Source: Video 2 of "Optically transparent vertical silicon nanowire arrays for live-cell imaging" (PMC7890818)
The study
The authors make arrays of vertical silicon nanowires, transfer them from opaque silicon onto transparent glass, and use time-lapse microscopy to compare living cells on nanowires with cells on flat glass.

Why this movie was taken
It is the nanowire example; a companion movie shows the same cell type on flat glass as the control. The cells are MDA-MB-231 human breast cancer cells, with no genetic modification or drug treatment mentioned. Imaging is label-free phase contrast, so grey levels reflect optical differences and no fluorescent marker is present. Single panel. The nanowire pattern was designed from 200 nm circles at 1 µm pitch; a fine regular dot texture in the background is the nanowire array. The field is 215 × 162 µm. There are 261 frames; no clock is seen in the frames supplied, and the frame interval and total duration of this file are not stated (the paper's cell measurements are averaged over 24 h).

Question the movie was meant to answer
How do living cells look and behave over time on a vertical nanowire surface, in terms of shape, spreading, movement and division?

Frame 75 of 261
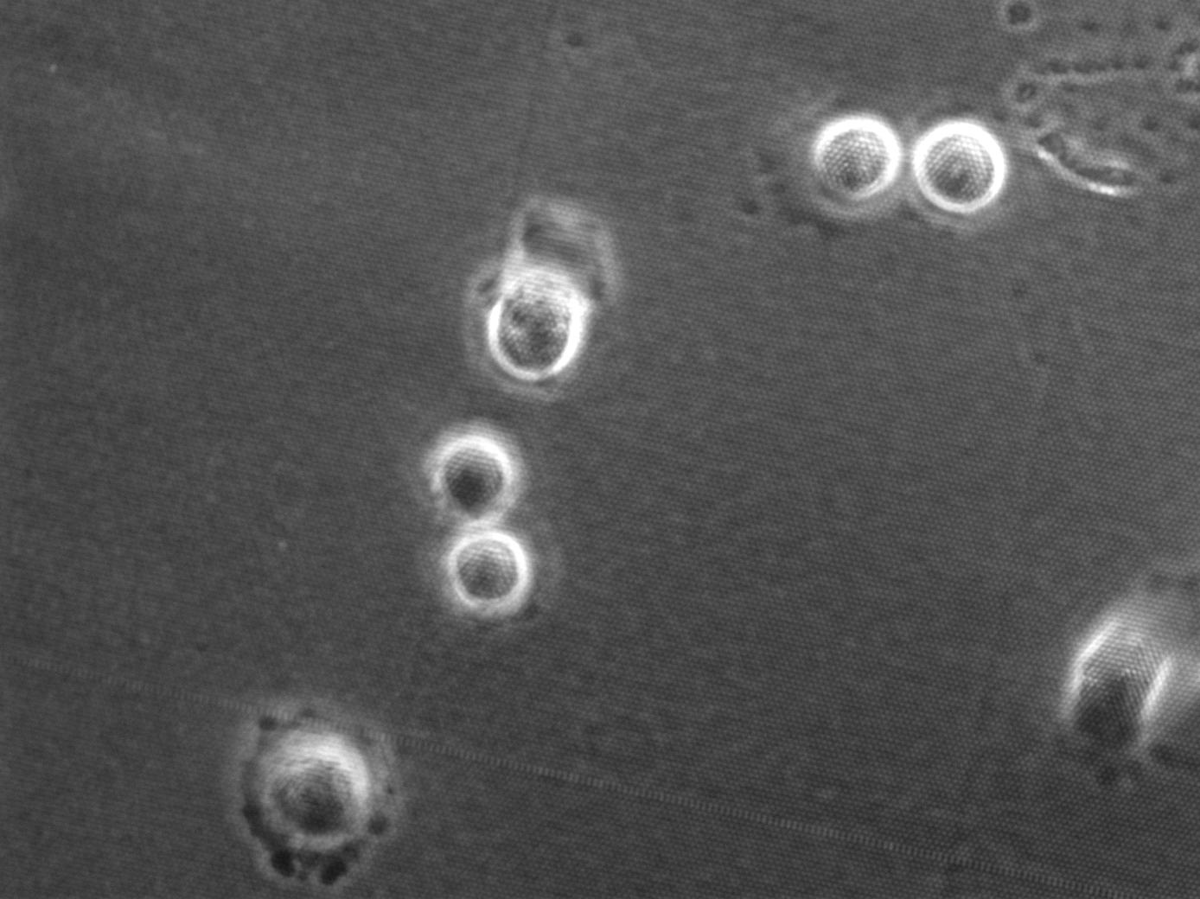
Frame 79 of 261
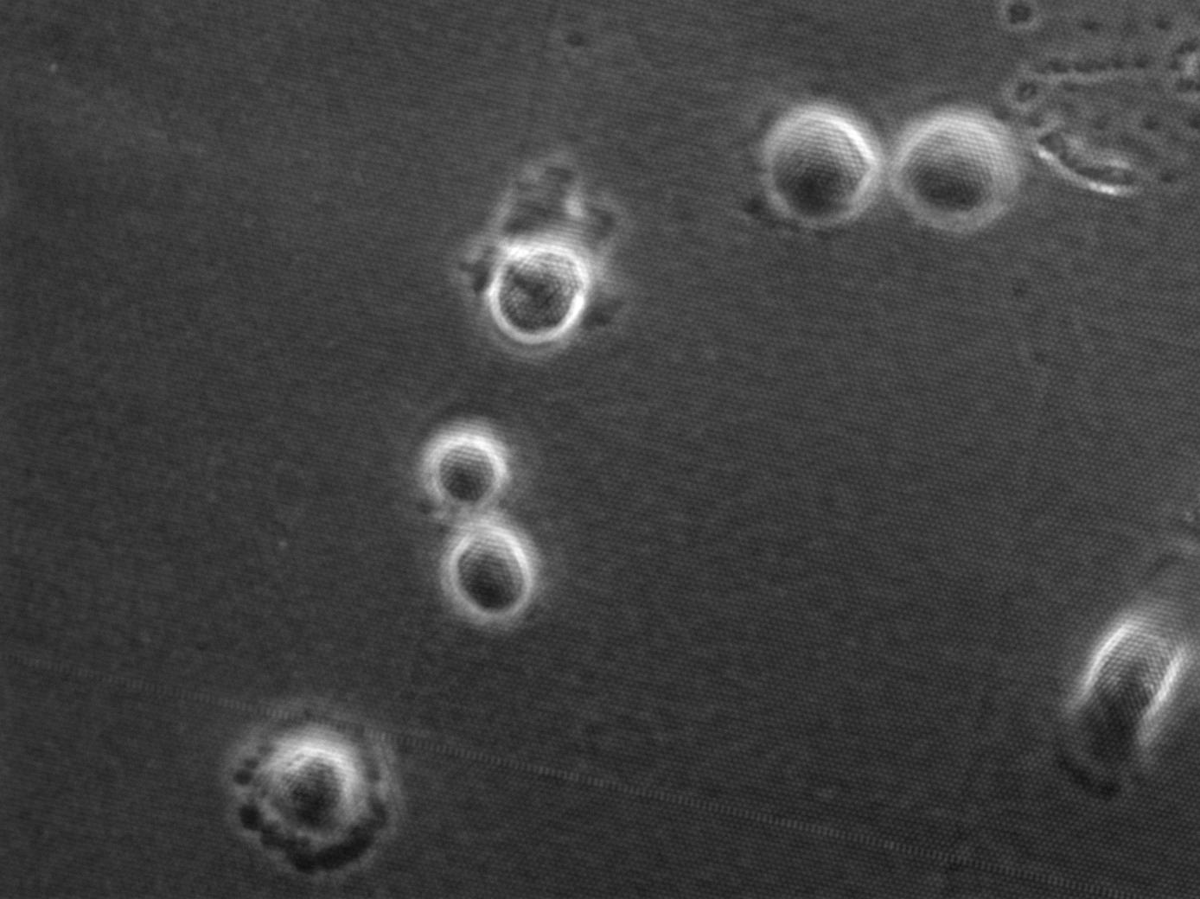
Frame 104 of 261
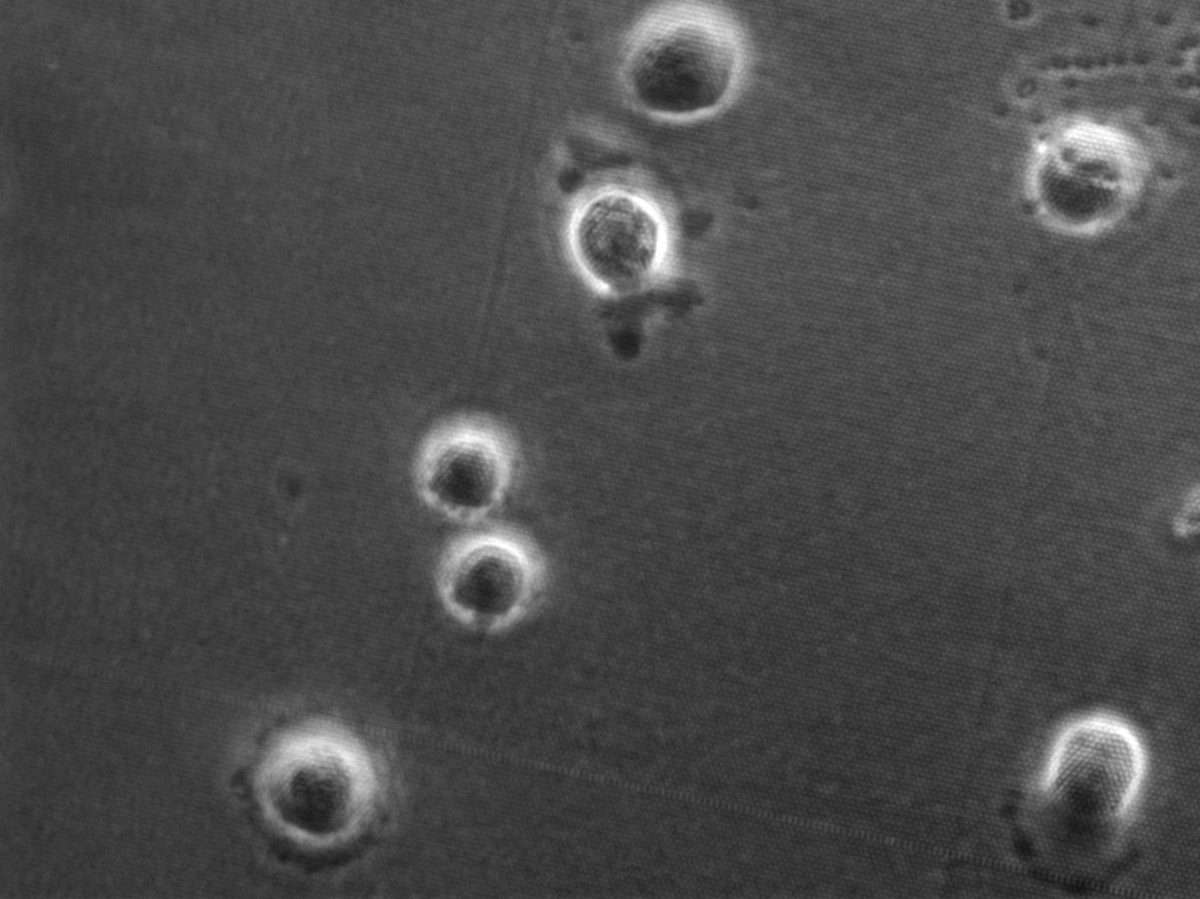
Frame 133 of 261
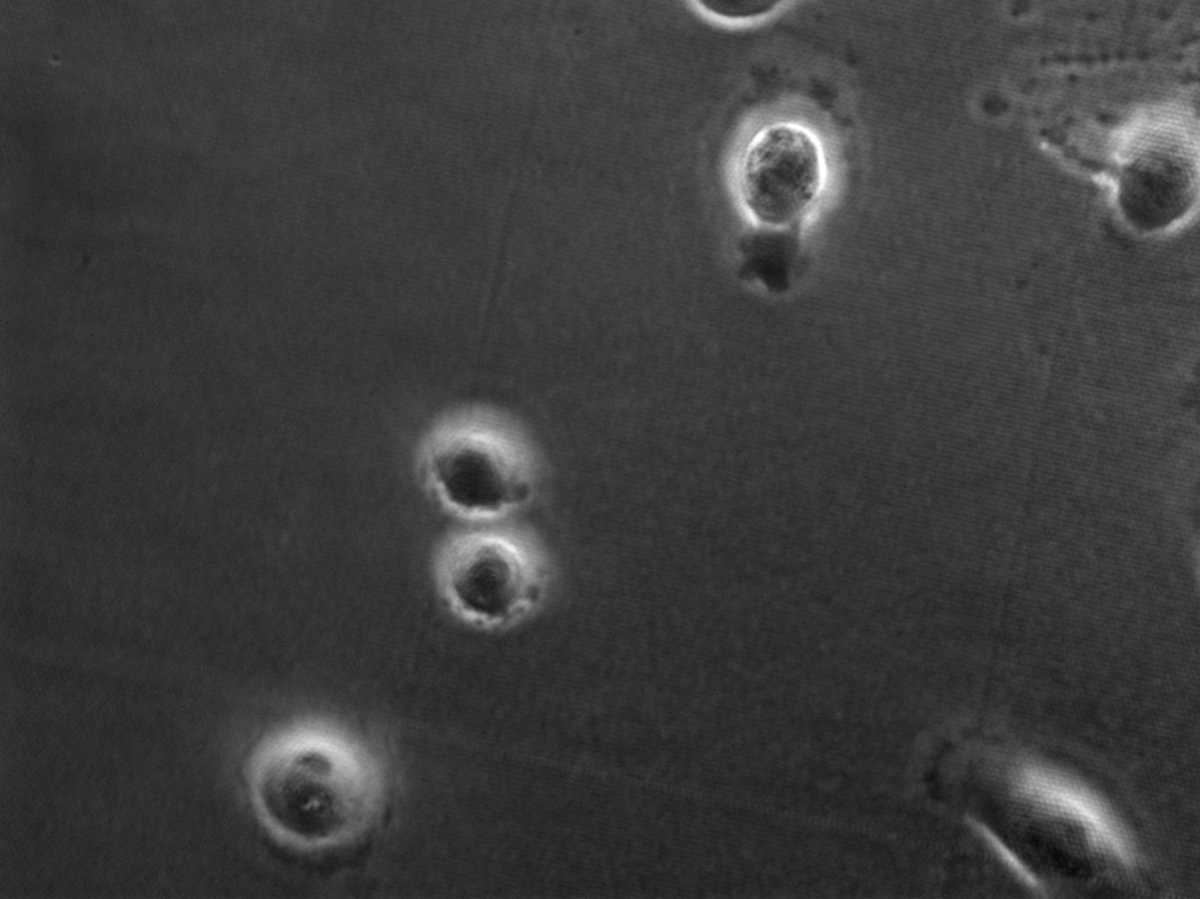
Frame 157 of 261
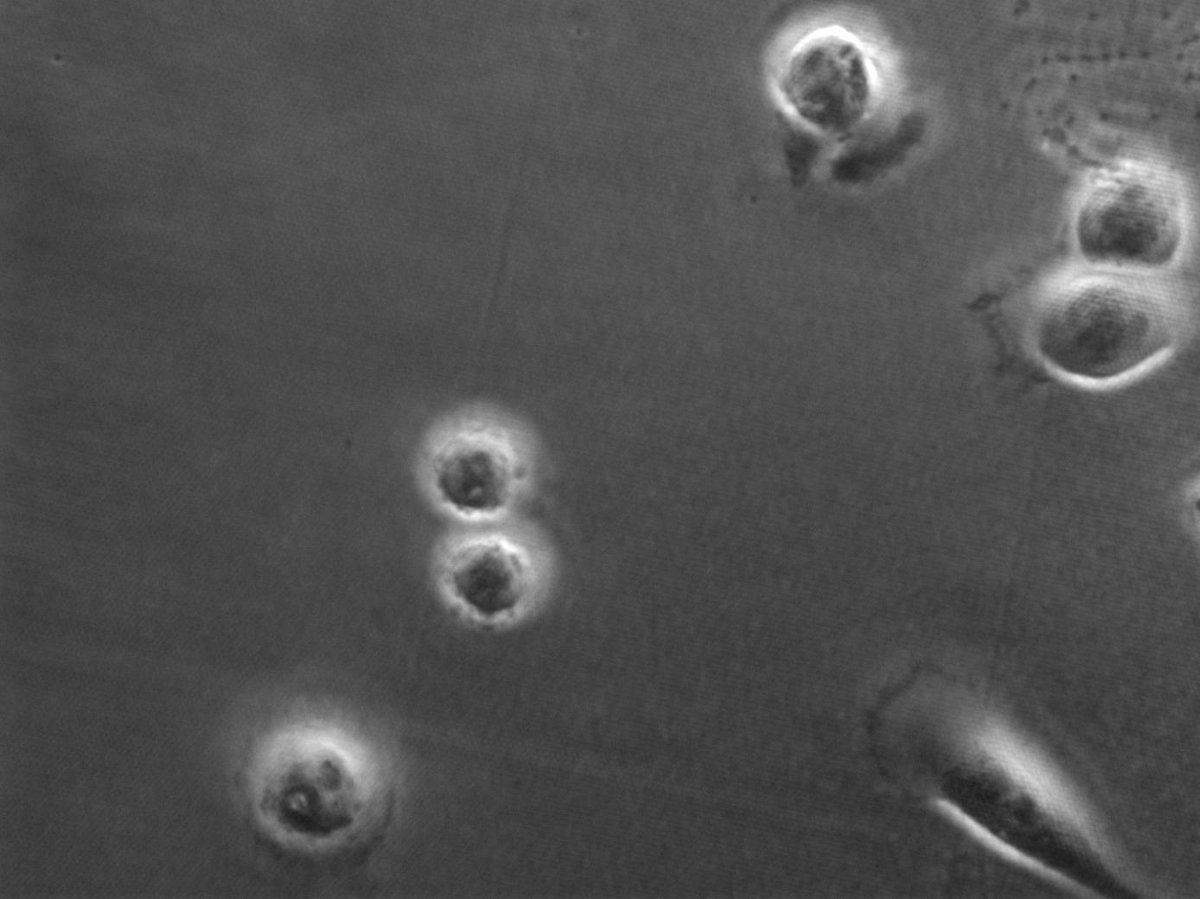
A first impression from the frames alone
A daughter returns to its mother's deposit and stays there until another cell touches it. Seen: the mother leaves a rod and dots by frames 23-27. After division the right daughter moves to this material (82-97), overlaps it to about frame 112, stays linked to it for many frames, and lets go around the newcomer's contact at 149-157. Its sister goes the opposite way. Inference: the deposit may be a local adhesive or signalling site, such as self-laid matrix or migrasome-like material, that favours attachment on a surface where adhesion is otherwise unreliable. Only one encounter is seen, and the daughter was born close to it, so chance is a real alternative.

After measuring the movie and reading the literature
The mother's "deposit" was there before she left
A newborn cancer cell does crawl onto a rod-and-dot mark near where its mother had sat and stays attached for about five hours, but the mark was already under the mother when filming began and is probably a flaw or contaminant on the nanowire surface, and nearby cells stay stiller with no mark at all.

The first reader saw a daughter cell return to material left by its mother, stay, and release when another cell touched it. The movement is real (one event); the material's origin is misread. What the mark is made of, and whether cells prefer it, cannot be tested here.

After the upper-right division the right daughter, born about 7 µm from the tip of a curved rod, moves onto it around frames 86-97, covers it to about frame 108, and stays attached by a bright tail until frames 155-159, when a newcomer reaches it. At five minutes per frame that is roughly 5.5 hours. Its sister leaves up and left.

The mother did not leave the rod at frames 23-27. The field slides by over 100 pixels in frames 2-4, and once the site enters view the dots are beside her and the rod shows through her body. A template from frame 75 finds the rod in frame 3 with correlation 0.81; the next site scores 0.38, and off-site matches in 20 other frames reach 0.64. Frames 2, 4 and 5 peak where the stage movement predicts, but their scores alone (0.59-0.66) would not be decisive, and frames 6-11 fail.

A substrate flaw or contaminant is most likely. The mark is fixed and changes contrast with focus. The other nanowire movie has a similar dot arc on cell-free surface from its first frame, and dots there emerge as a cell moves off. None of three areas vacated during this film keeps such a mark. The supplement describes fallen or entangled wires. Against this, the dot row is about 15 degrees off the lattice, so it is not a line of missing wires, and cells had about three hours on the surface before filming, so older cell residue remains possible (about 20%). The supplementary micrographs could not be shown.

The long stay is not special: over frames 90-153 a cell and a pair of daughters on unmarked surface moved 1.0 and 1.2 µm net, while the 'dwelling' daughter advanced about 22 µm. Release at the newcomer's touch is one coincidence; the mother and a protrusion of the middle cell let go without one.

Return to own footprints, re-occupation of the mother's footprint and nanowire pinning are already published. The source paper does not describe this event. The movie gives no evidence for inherited adhesive memory or migrasomes.

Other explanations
1. Cell-laid residue or migrasome-like material made before filming, about 20%. For: the mother sits on it at f1-3; about 3 h of culture came first; the row ignores the lattice; a cell's lamella edge can itself look like a chain of dots (f150). Against: 0 of 3 areas vacated during filming keep such a mark; dots spread beyond her outline.
2. Deposit laid at f23-27, as first read: under 3%. Contradicted by f3.
3. Attraction to or preference for the site, whatever its origin: about 12% (not exclusive with origin). For: mother, one daughter and a protrusion of the middle cell (f188-211) contact it. Against: 1 of 2 daughters, born next to it; immobility is normal off the mark; 0 visits to the Video 3 arc in the frames viewed.
4. Release caused by the newcomer: about 35%. For: timing, f155-159, 1 event. Against: the mother (f25) and the middle cell's protrusion (f211-214) let go with no visible newcomer, 2 of 3 releases.
5. Re-occupation of the mother's footprint along retraction fibres: weak. No fibre from the rounded mother to the rod is seen at f30-53, and contact starts well after division.

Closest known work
Nearest: PMC8257581 (opened, passages): MDCK cells leave fibronectin/laminin footprints that attract them back. Same: the idea of returning to one's own deposit. Differs: conditioned substrates and many cells there; here the mark precedes the supposed deposition.
PMC7614879 (opened, passages): daughters respread along retraction fibres into the mother's footprint. Same: re-use of the mother's site. Differs: happens during respreading, via attached fibres.
PMC4686997 (opened, passages): fibroblasts pinned by GaP nanowires, moving briefly after division until they meet wires. Same: pinning, immobile daughters. Differs: array-wide, no local mark.
PMC7890818 (opened): source; reports transfer flaws, not this event.
PMC11473597 (not opened; abstract only): migrasome review.
What is left as new: nothing established; only one cell holding to one mark of unknown composition.

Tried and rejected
Tested whether the dots are a row of missing wires: the row is about 15 degrees off the lattice, so that simple version is rejected. Template matching failed at f6-f11 (maximum 0.3-0.5), when the mother is spread over the rod and focus has shifted; f2, f4 and f5 scores overlap the off-site range. The left-dots template was uninformative early (0.61 in all of f3-f11). The dot/rod stability scan was limited by drift and focus. First segmentation gave no output; the faster one merges touching cells, so birth distance was read by eye and the other daughters tracked as a pair. The middle cell linked for only 17 frames and was not used. Spot counts in f60-76 include cells then present, and whole-frame counts in Videos 1 and 3 include cells, so only the f240-260 counts in vacated areas were used; the 4 spots in one area were not identified.

